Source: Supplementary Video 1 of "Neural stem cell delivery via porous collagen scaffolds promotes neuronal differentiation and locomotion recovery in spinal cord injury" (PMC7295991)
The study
The authors seed mouse embryonic (E13.5) cortical neural stem cells (NSCs) into porous collagen-based scaffolds, examine their growth, differentiation and activity in culture, and test seeded scaffolds as grafts in a mouse spinal cord injury model.

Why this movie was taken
It is part of the culture work on spontaneous activity in single cells. NSCs were grown in a collagen scaffold without glycosaminoglycan for 5 days in vitro, loaded with the calcium dye Fluo3 (green, brighter when cytosolic calcium rises) and imaged live in complete medium supplemented with 7.5 mM KCl. Blue is the scaffold, going by the matching figure. Single panel, no printed clock or scale bar. The 256 by 256 pixel format matches the paper's confocal recordings (40x water objective, 2 frames per second), but the frame interval of this file is not stated; each image may appear twice. Whether bicuculline, a GABA-A antagonist used in some recordings, was present is not stated.

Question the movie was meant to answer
Does the calcium signal in individual cells inside the scaffold change over time, and if so, in which cells and with what timing?

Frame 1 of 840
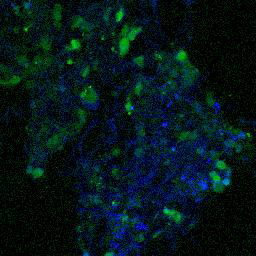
Neural stem cells from embryonic mouse cortex are living on the walls of a porous collagen scaffold, and after 5 days the population probably mixes progenitors with young neurons and glia, which this dye cannot tell apart. Such cells normally hold cytosolic calcium near 100 nM by pumping it out or into the endoplasmic reticulum. It rises when voltage-gated channels open, transmitter receptors are activated or internal stores release it. The added KCl reduces the potassium gradient and so depolarises the membrane, bringing excitable cells closer to opening those channels. The movie tests whether individual cells then produce calcium transients, and whether neighbours fire together or independently.

At the start, Fluo3 fills many cell bodies to very different levels. Rounded cells cluster along the scaffold's edge, others lie singly on or within it, and a few are elongated. A large rounded body with bright puncta, either one big cell with dye held in organelles or several small cells packed together, sits against the collagen above a dimmer, drawn-out cell or chain of cells. Fluo3 is not ratiometric, so a bright cell may have high calcium, more dye or simply better focus. Activity cannot be judged yet; these levels are each cell's starting reference.

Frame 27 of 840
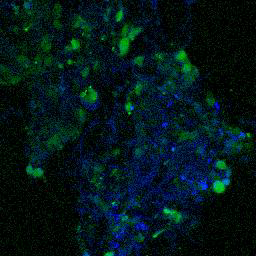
Individual cells are already producing calcium transients, and they do so out of step. In the rounded cluster at the scaffold's edge, one cell starts bright, declines over about fifteen frames and merges into the background. The round cell beside it, dim until then, brightens abruptly between frames 15 and 21 and has dimmed only slightly since. So abrupt an onset is what calcium entry through channels or store release would give. Nearby cells and collagen stay in place, so a focus shift is unlikely.

On the opposite edge, the smaller of two touching cells fills with calcium from about frame 21 and is near its peak at 27, while its brighter-loaded partner stays level. Elsewhere, a small cell low in the scaffold flares around frame 13 and fades, a thin process near it lights up late, and a cell on the upper edge has just brightened. Many others stay steady. KCl bathes all the cells, so it probably raises excitability while each cell's channels and inputs set its timing. One neighbour following another once does not show signalling between them. The starting levels were not all resting ones: some cells were already mid-transient.

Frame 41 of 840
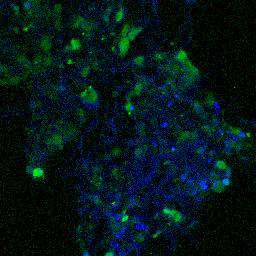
The clustered cell at the scaffold's edge has ended its transient, and other cells have begun theirs. It stays bright until frame 29, has dropped sharply by 33, and is near its low level by 37. That is more a plateau followed by a drop than a slow decay. Probably calcium entry or store release kept pace with removal for a while and then stopped, letting pumps bring calcium down; Fluo3 nearing saturation could also flatten the top. Its rounded neighbour above hardly changes.

On the opposite edge, the two touching cells fire one after the other. The smaller one, high at 27, is back near its low level by 35; the brighter one then rises from 36 to 41. Both are excitable, and contact does not make them fire together. Low in the scaffold, a drawn-out cell or process lights up at about 35, and the small cell that flared around 13 brightens again from about 35, while the nearby thin process and the recently active cell on the upper edge fade. These opposite changes, with cells and collagen in place, again support cell-by-cell timing under shared KCl.

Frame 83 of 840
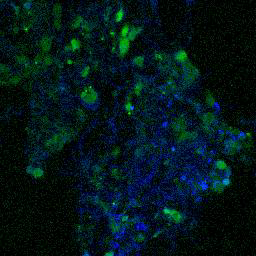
One small cell low in the scaffold now fires repeatedly: after its flare around frame 13, its calcium is high at 41, falls by 55, is high again at 69-71 and has fallen by 83. Two successive gaps of 28-30 frames suggest a regular rhythm. To fire again, it must have cleared calcium and recovered its channels or refilled its stores; which of these sets the interval cannot be seen.

The brighter cell of the touching pair behaves differently. It holds high calcium to frame 48, drops by 55 and stays at a lower level, while the repeating cell rises again. Longer and shorter signals under the same KCl suggest differences in channels, stores or cell type.

A drawn-out cell or process beside the repeating cell, last active around 35, lights up again at 83 as that cell dims, while another cell just above them was active around 73. These three near neighbours therefore fire at different moments. An elongated cell higher up brightens from 69, and a dim oval cell inside the scaffold appears by 83, so activity remains scattered rather than network-wide.

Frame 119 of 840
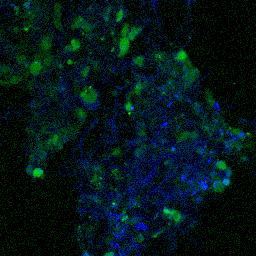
Silent cells continue to be recruited while earlier responders recover, each on its own schedule. A round cell in the upper left, lost in the background until frame 107, is clearly filled with high calcium at 113 and stays so at 119. Onset within six frames with cells and collagen in place suggests rapid channel opening or store release. A cell just below the large punctate body instead climbs gradually from about frame 105, perhaps because slow entry or release only slightly outpaces removal.

The brighter cell of the touching pair rises again at 117-119, so its earlier sustained signal did not exclude recurrence. In the edge cluster, the inner cell that was bright at the start peaks near 97 and falls by 107 while the upper cell stays nearly steady. The small repeating cell is high again around 101, keeping its interval near 30 frames. The drawn-out structure beside it has faded, and so has the upper elongated cell. The large punctate body is not silent either: calcium rises by about half in one flank between about 85 and 105, and its top brightens alone around 113. A part can thus rise without the rest, as expected of several packed cells or of one cell with local release sites.

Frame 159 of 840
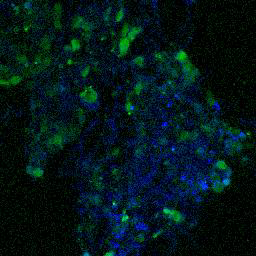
Recurrent firing is now evident in more than one cell, and the cells switch calcium off on different schedules. The upper-left round cell that had just been recruited is back in the background by frame 127, a transient of about 14 frames: entry or release must have stopped quickly and pumps cleared the load. The touching pair's brighter cell peaks at 125, then falls to a lower level by 139 and stays there. The lowest cell of the edge cluster fires again at 123-137, about 104 frames after its first transient near 25, while the inner cell beside it, which peaked at 97, and the upper neighbour stay low or level.

The small repeating cell low in the scaffold is high near 131 and again at 159, holding its roughly 30-frame interval. Intervals differing more than threefold under the same KCl point to recovery set inside each cell. In the large punctate body, the lower part now brightens around 127, a different part from the flank that rose at 95. Meanwhile, an elongated cell at the far left is rising steeply, its tail-like extension bright by 157 and its body filling by 159, and the slow riser below the punctate body has faded.

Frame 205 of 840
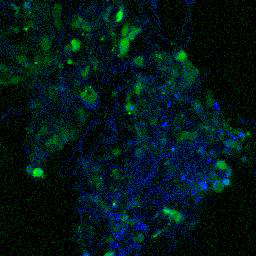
The cells are repeating their transients, each at its own pace. In the touching pair, the smaller cell fires at about 185-199, peaking at 191, and the brighter cell follows: it stays at its lower level to frame 189, jumps by 197 and is still high at 205. The same order was seen at 29 and 43, but the brighter cell also fired alone at 125, so it does not need its partner as a trigger. Its rises at 37, 117 and 193 make its interval close to 80 frames. The small repeating cell low in the scaffold is high at 161, dimmer near 174-182, high again around 190 and dim by 205, which fits its roughly 30-frame interval. Different intervals under the same KCl point to cell-specific recovery, probably store refilling or channel recovery, rather than a shared pacemaker.

In the edge cluster, the inner cell fires again around 187, 90 frames after its last peak, without the lowest cell. A distant elongated cell near the top also rises between 190 and 197. One coincidence with the pair does not show coupling, and most cells do not join in. The far-left elongated cell peaks near 163 and drops after 167. The slow riser below the large punctate body brightens again by 181 and fades, so slower signals can recur too.

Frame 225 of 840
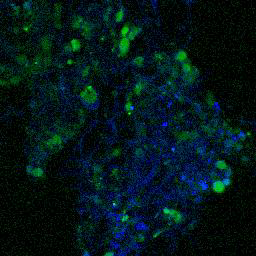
The lowest rounded cell of the scaffold-edge cluster fires again, while its upper neighbour stays almost steady. It remains dim to about frame 221 and is full of high calcium by 225, an onset within a few frames that suits abrupt channel opening or store release better than slow leak. Its peaks near 25, 129 and now 227 lie about 100 frames apart, so this cell has a slow cycle of its own.

The touching pair's brighter cell has switched off, staying high to about 208 and falling by 213, presumably because calcium entry or release ended and pumps took over. The small repeating cell low in the scaffold is high again around 215-222, still close to its roughly 30-frame interval. A cell in the upper group stays high from about 209 as the elongated cell above it fades, and the sloping upper-edge cell reactivates by 225. With rises and falls coexisting, the activity remains unsynchronised.

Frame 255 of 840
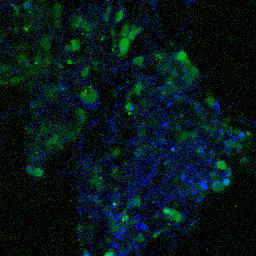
The lower cell of the scaffold-edge cluster completes its transient: calcium stays high to frame 230, falls markedly by 235 and is near its low level by 240, where it remains. Entry or store release probably stopped and pumps cleared the load within about ten frames. Its upper neighbour again stays steady, so one cell's large transient does not recruit the adjacent one.

The small repeating cell low in the scaffold dims at 230–235 and peaks again at 245–250, keeping its roughly 30-frame interval. A cell just above it also lights up from 245; a single overlap does not show coupling. A round upper-left cell, probably the one active at 113–119, flashes only around 235–240. The slow riser below the large punctate cell brightens again from 245, and so does an upper-edge cell farther along, while the sloping cell's lower part and a cell in the upper group fade. Recurrence is thus spreading to more cells in our record, still without a common beat.

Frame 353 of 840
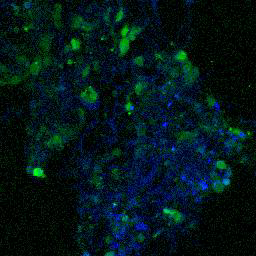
The cells keep firing on their own clocks, and the edge cluster shows its two excitable members clearly. The inner cell is high in calcium around frame 269, 82 frames after its last peak, whereas the lowest cell flares strongly at 337 and is back down by 353; the upper neighbour shows no comparable transient. The inner cell now leads the lowest by about 70 frames instead of following it closely, as expected of two independent cycles of unequal length.

The touching pair's brighter cell is high around 275 and again at 351, extending its spacing of about 76 frames to five activations, which suggests a stable, cell-specific recovery process. Its smaller partner fires alone at 309-323, midway between those two. The upper-left round cell is filled again at 353, about 124 frames after its flash near 235 and close to its previous gap of 118. The small repeating cell peaks at 279, 307 and 337, keeping its shorter interval. The distant elongated cell near the top and the upper-group cell fire around 295 and 343. A cell at the scaffold's far tip brightens at 271 and 353, matching the touching pair's brighter cell twice despite lying on the opposite edge; two cells with similar intervals can fall into step by chance.

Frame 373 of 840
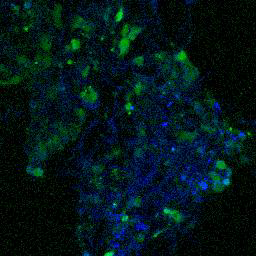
Several transients end here, each on its own schedule, while other cells start new ones. In the touching pair, the brighter cell holds high calcium to frame 356, drops by 361 and settles near its lower level by 365, repeating its earlier plateau-then-drop; probably entry or release stops abruptly and pumps take over. The far-tip cell fades over the same frames, now overlapping in decline as well as activation, but that alone does not show coupling. The upper-left round cell stays filled until about 363 and then vanishes into the background; its transient again lasts about 14 frames, so the cell repeats nearly the same event each time.

In the edge cluster, the inner cell flares at 366 and has largely subsided by 373, without a matching flare in its upper neighbour. The small repeating cell peaks around 363-366, again about 30 frames after 337. Below the large punctate body, whose flank is mildly raised, the slow riser climbs once more toward 373, so its gradual activation also recurs.

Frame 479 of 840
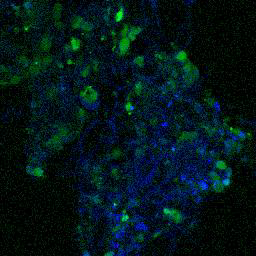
The cells keep firing independently, and both members of the touching pair do so in turn. The brighter cell is at its lower level at frame 408, full of calcium around 425 and down again by 444. That is about 74 frames after 351, so its recovery process still works after many activations. As it declines, the smaller partner rises and peaks at 445. This time the smaller cell follows rather than leads, which argues against one simply triggering the other.

The edge cluster's lowest cell also fires, at 427-441, about 95 frames after 339, and the inner cell follows at 471. The small repeating cell continues at 397, 425 and 455.

Along the scaffold wall above the pair, calcium rises in different places at different times: a mid-wall patch peaks near 415 and 463, and one lower on the wall near 419 and 467. Around 445-455 the signal extends down from the slow riser below the large punctate body. These are probably several dim cells or processes keeping separate cycles; no front is seen travelling along the wall. The lower part of the punctate body brightens around 409 while its top fires near 431 and 475. By 479 the distant elongated cell near the top is high again, while a cell at the scaffold's lowest margin has dimmed since its peak near 441.

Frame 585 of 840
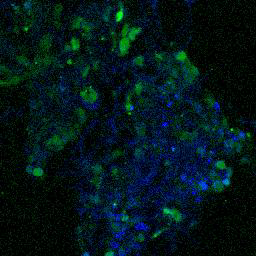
In the edge cluster two cells fire in close succession. The lowest is full of calcium around frame 533 and back near its low level by 547, when the inner cell beside it starts to brighten; that one peaks at 553 and has subsided by 565. The inner cell has trailed the lowest by a changing interval, roughly 72, 58, 40, 28, 38 and now 18 frames over six cycles. An early trigger would give one fixed delay, so most of this drift is what two separate cycles of slightly different length would produce. Their upper neighbour stays nearly steady throughout.

In the touching pair, the brighter cell is high around 497 and 571 and lower between them and at 585. Its spacing is now 72-74 frames, slightly shorter than the 80 seen at first, so a cell-specific recovery process, perhaps store refilling or channel recovery, still returns it reliably to firing. Its partner stays quiet here.

The distant elongated cell near the top, dimmer after 490, is high again at 585 while the pair's cell is low, which argues against a fixed link between them.

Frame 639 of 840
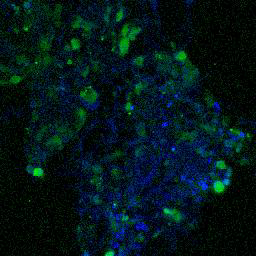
The edge cluster's lowest cell fires again, filling with calcium between frames 630 and 639 after staying low since its last transient near 535. Its peaks at 25, 129, 229, 339, 433, 535 and now 639 are 94-110 frames apart, so it has a slow recovery cycle of about 103 frames. Its upper neighbour remains steady.

The touching pair's smaller cell fires at about 621-637 and the brighter one fills from 635, 72 frames after 571. The brighter cell's onset comes within two frames of the distant cluster cell's. This is probably two different cycles meeting by chance, since the pair's cell was low when the cluster cell fired at 535.

Faster cycling persists too: the small repeating cell low in the scaffold is bright at 591 and 619. The round upper-left cell fires at 611, again about 125 frames after its last transient, while the distant elongated cell near the top fades after 594. The far-left elongated cell, quiet since a strong transient near 163, is high again by 639. The cells still show no common beat.

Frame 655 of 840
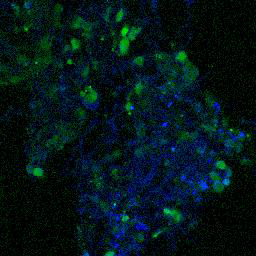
The edge cluster's lowest cell shuts its transient off: calcium is still high at frame 642, falls through 644-647 and is low by 652. That matches the clearance of about ten frames seen after 230, so the cell probably ends entry or store release and pumps calcium away much the same way each time. The touching pair's brighter cell, which began within two frames of it, is only halfway down at 655. Their different durations support two separate cycles that met by chance.

After the lowest cell has dimmed, the inner cell beside it starts a sharp rise at about 655, some 20 frames behind, almost the same delay as in the previous cycle. Earlier delays ranged from 28 to 72 frames, so two similar delays running could be separate cycles drifting into step or the start of a real influence.

In the upper group, one cell brightens by 642-644 and stays high, while the slow riser and the far-left elongated cell fade. A thin process low in the scaffold brightens late.

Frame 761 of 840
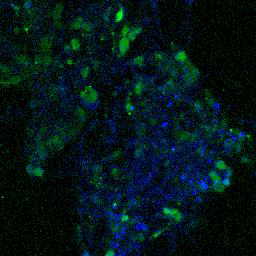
The edge cluster's lowest cell fires on the schedule its earlier peaks predicted: calcium is low from frame 655 to about 735, peaks near 745 and is low again by 757. That is about 106 frames after 639, strengthening the case for a slow recovery cycle, probably store refilling or channel recovery. The inner cell completes its transient at 659 and is rising again at 761, once more close behind. Its last three delays are all about 20 frames, after the shifting ones of earlier cycles, and its own interval has lengthened from 82-104 to 106 frames, matching the lowest cell. Either the two cycles have drifted into step, or a weak signal, perhaps through gap junctions or released ATP, has begun to hold them together. The upper neighbour stays steady, so any influence is selective.

The touching pair's brighter cell is low by 662, high again at 709-727 and lower by 743, just as the cluster cell peaks. This supports chance as the reason for their near-simultaneous onset before 639. Its smaller partner fires right after it, at 725-739. The upper-left round cell fires near 737, and the distant elongated cell near the top around 683 and 759, still on separate timing.

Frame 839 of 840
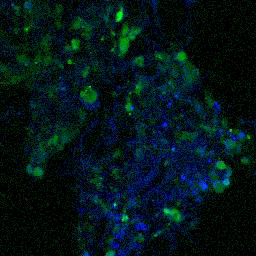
The touching pair's brighter cell fires once more, keeping its cycle to the end of the recording. Its calcium is low at frame 774, high at 787 and low again from about 800, 72 frames after its previous peak at 715. Repeated clearance and recovery have not visibly exhausted it. Its smaller partner, active near 731, stays quiet here, in keeping with its longer and less regular gaps of 104-182 frames.

The distant elongated cell near the top dims by 774 and is high again at 839. Its last two intervals are 76-80 frames, shorter than the roughly 100 of earlier cycles, so a cell's cycle length can change. In the edge cluster, the inner cell peaks at 765 and subsides, while the lowest cell stays low until a slight rise in the last frames, where its next transient is due. Whether one influences the other therefore remains open.

The small repeating cell continues at 783 and 809, its interval now nearer 26 than 30 frames. Along the wall, one patch brightens at 787 and 839, with a more diffuse signal higher up at 800, while the top of the large punctate body fires again near 797. Overall, individual cells fire repeatedly without a shared beat. Fluo3 alone cannot say which are neurons, or whether KCl is required.

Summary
Cells grown from embryonic cortical neural stem cells live on and in a collagen scaffold. Each normally keeps cytosolic calcium low with pumps, until channels open or internal stores release it. Added KCl should depolarise them all, yet they fired on separate schedules. At frame 1 they already differed widely in Fluo3 signal, and some were mid-transient. By 27-41, individual cells were rising and falling while their neighbours and the collagen stayed in place.

Repeats followed, and many were regular. The touching pair's brighter cell fired eleven times, every 74 frames on average, from 43 to 787. A small cell low in the scaffold repeated about every 28 frames, the edge cluster's lowest cell about every 103, and a round upper-left cell about every 124. Fast transients rose in about 4-5 frames and lasted 10-18; some others climbed more slowly. Some cells, such as the edge cluster's upper one, barely changed. Activity persisted to 839, probably because cells repeatedly cleared calcium and recovered.

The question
Yes, for individual cells. Calcium clearly changes in the touching pair's brighter cell (high at 119, lower at 255), the edge cluster's inner cell (bright at 1, dim at 119) and the distant elongated cell (dimmer at 255, high at 585 and 839). Scaffold and steady neighbours hold position and brightness, so focus drift is unlikely. Timing is cell-specific: cells have different intervals, and the number active together varies no more than independent cells would give.

Spacing can be given only in frames because the interval is unstated. The movie does not identify neurons, progenitors or glia. Without a low-KCl comparison, it also cannot show whether the activity depends on KCl.

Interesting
First, both touching cells oscillate but not together. The brighter one keeps its 74-frame cycle; the smaller fires at 29, 191, 315, 445, 627 and 731, sometimes just before and sometimes just after it. This suggests cell-intrinsic oscillators built on channels or stores. In human midbrain stem cells, spontaneous transients were reduced by removing external calcium or by thapsigargin (PMC5671755), so both sources are plausible here. I am confident of the recurrence but not the mechanism. Thapsigargin, calcium-free medium, or nifedipine and tetrodotoxin would separate store release from entry and spiking.

Second, a few pairs deserve a coupling test. The edge cluster's inner cell trailed the lowest by 72, 58, 40, 28 and 38 frames, then by 18-20 in the last three cycles. Early drift suggests separate clocks; the later constancy could be weak locking or chance. A far-tip cell peaked within about eight frames of the pair's brighter cell in nine of eleven cycles, across the scaffold, but it was noticed among many possible pairs. Longer recordings, gap-junction blockers, apyrase, or stimulating one cell while recording the other would test both.

Third, the large punctate body is active in parts. Its flank, lower part and top rise at different times (for example 95, 127 and 113), the top about every 50 frames. It is probably several packed cells, though local release within one cell is possible. A nuclear and membrane stain with a z-stack would decide.

